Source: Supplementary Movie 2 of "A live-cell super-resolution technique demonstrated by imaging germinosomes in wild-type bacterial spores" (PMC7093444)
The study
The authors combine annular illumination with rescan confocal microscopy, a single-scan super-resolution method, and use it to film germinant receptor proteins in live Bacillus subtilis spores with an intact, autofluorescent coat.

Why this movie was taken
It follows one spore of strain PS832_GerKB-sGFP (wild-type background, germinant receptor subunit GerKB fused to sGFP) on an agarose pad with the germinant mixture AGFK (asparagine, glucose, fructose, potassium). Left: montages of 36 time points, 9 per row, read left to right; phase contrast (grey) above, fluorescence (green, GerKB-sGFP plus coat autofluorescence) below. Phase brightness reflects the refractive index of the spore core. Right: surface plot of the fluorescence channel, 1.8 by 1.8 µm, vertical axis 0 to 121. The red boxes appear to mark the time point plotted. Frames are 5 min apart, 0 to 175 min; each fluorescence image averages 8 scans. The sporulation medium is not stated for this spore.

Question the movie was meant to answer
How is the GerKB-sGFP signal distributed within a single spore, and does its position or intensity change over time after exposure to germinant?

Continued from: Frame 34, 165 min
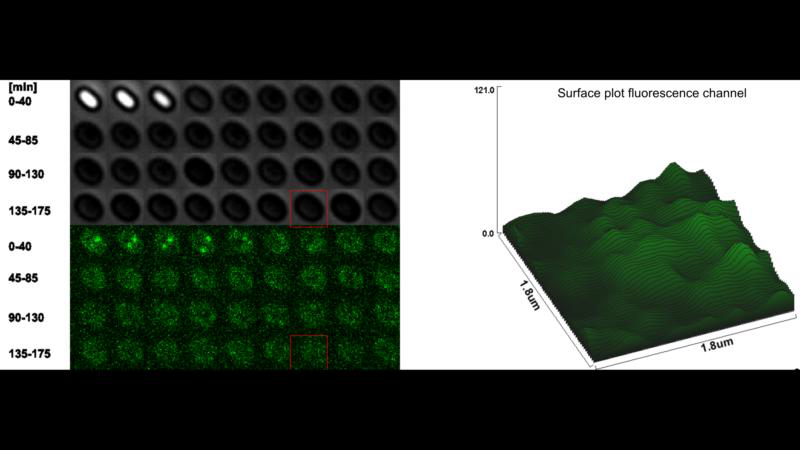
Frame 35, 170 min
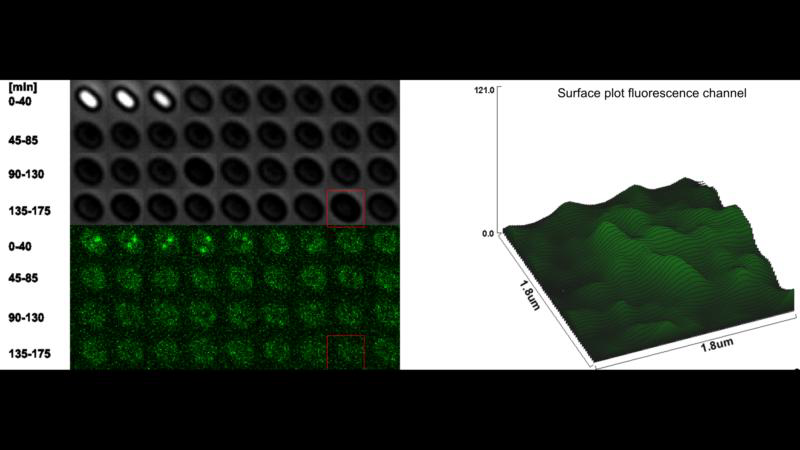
The germinated spore shows no lasting change between 165 and 170 min: its core stays phase-dark and hydrated, it does not elongate, and GerKB-sGFP does not re-cluster. The modest peak at 165 min has subsided, and a low ridge now rises on the other side of the spore body, still far below the original clusters and no larger than earlier flicker.

In phase contrast the spore again looks evenly dark and slightly larger, as at 105 min, but the montage shows its faint inner detail returning at 175 min. Swelling at the start of outgrowth should persist and progress, so a second brief focus shift is more likely, and it may also have altered this frame's fluorescence. The spore thus probably remains intact and germinated, with its receptors either dispersed below the coat's autofluorescence or no longer fluorescent, more than two and a half hours after core hydration.

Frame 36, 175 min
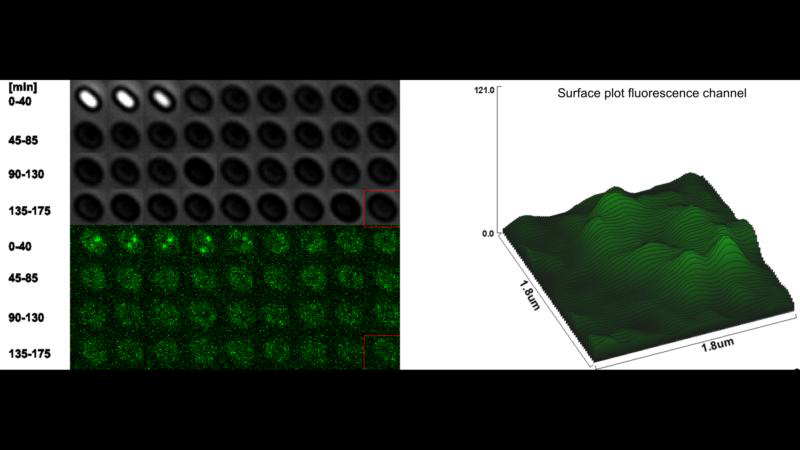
The germinated spore ends the movie in the state it reached by about 30 min: its core is phase-dark and hydrated, it does not elongate, and GerKB-sGFP has not re-clustered. The faint inner detail is visible again in phase contrast, as expected if the 170 min change was a focus shift and not swelling. The ridge has given way to several mounds around a lower middle, still far below the original clusters and no larger than earlier flicker. The lower middle recurs in the average of all frames since 30 min, so the residual signal is a shell, as coat or inner membrane would give. This signal has faded by roughly a fifth since 30 min, which slow bleaching could explain.

In this spore, then, the clusters held while the core was bright, survived the main fall in refractility between 10 and 15 min, broke up as the core went from grey to fully dark by 20 min, and were gone by about 25 to 30 min without returning. Cluster loss therefore followed commitment, and probably reflects receptors spreading through a newly fluid, expanded inner membrane. Bleaching or degradation remains possible; a spore without sGFP, filmed the same way, would show how much of the remaining signal is coat autofluorescence.

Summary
A dormant *B. subtilis* spore keeps its core dehydrated and loaded with CaDPA. In earlier work, AGFK acts through the GerB and GerK receptors in the inner membrane, triggering CaDPA release, cortex digestion and core hydration. Here the core stayed phase-bright through 10 min, dimming by then, was grey at 15 min and almost black at 20 min, while the spore widened from about 1.07 to 1.27 µm. It therefore lost most of its refractility within one five-minute interval and completed hydration in the next. GerKB-sGFP began as one strong peak with a shoulder that stood as a second peak by 5 min. Both clusters outlasted the main fall in refractility, the main one weakened. By 20 min only one weaker peak remained, at 25 min a broad remnant at its site, and by 30 min nothing above the flicker that followed. Receptors probably spread through an expanded, newly fluid inner membrane, though bleaching or degradation could contribute. From 30 to 175 min the spore stayed phase-dark, did not elongate and kept a low, fluctuating, shell-like fluorescence that faded by roughly a fifth, probably mostly coat autofluorescence.

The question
The movie answers this partly. GerKB-sGFP is concentrated in one or two off-centre clusters about 0.4 µm apart (0 to 10 min), above a broad signal that coat autofluorescence could largely explain. Its distribution and local intensity do change after AGFK: the smaller cluster brightens between 0 and 5 min, and the main one may; at 15 min the clusters sit about 0.63 µm apart and the main one is lower; a single weaker peak remains at 20 min and only a broad remnant at 25 min. No lasting cluster returns by 175 min. Loss therefore follows the main core transition and coincides with its completion. This order agrees with earlier work, in which GerKB foci peak around the fall in refractility and then disperse (PMC8943000). What the movie cannot show is whether the receptor dispersed, bleached or was degraded: the spore's total signal fell by about a fifth as the clusters went, the coat background hides a diffuse signal, and there is no sGFP-free control. It is also only one spore.

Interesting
1. The clusters outlived the main drop in refractility and broke up as the core went from grey to black. In other spores that last step accompanies cortex digestion and full swelling (PMC3772816), so breakup may need it. The order is clear in this spore; the cause is a guess. Film at intervals of seconds in wild type and in *cwlJ sleB* spores, which release CaDPA but cannot digest the cortex.

2. By 15 min the main cluster had lost about a quarter of its height while the smaller was less changed, and they lay about 40% farther apart, more than the 14% widening of the spore. They may be separate assemblies that loosen unequally and move in the expanding membrane. Confidence is low, since tilt or defocus could mimic this. Take three-dimensional stacks of many spores, with GerD labelled in a second channel.

3. The spore showed no outgrowth for about 160 min after darkening, apart from a creep of a few per cent in size that focus drift could explain. This need not be a stall: on minimal medium with AGFK, first division came about 254±34 min after phase-dark (PMC3607599). Nutrient limitation, damage or dead metabolism are also possible. Film for longer, add rich medium late and score elongation, with a membrane-potential dye as a viability check.

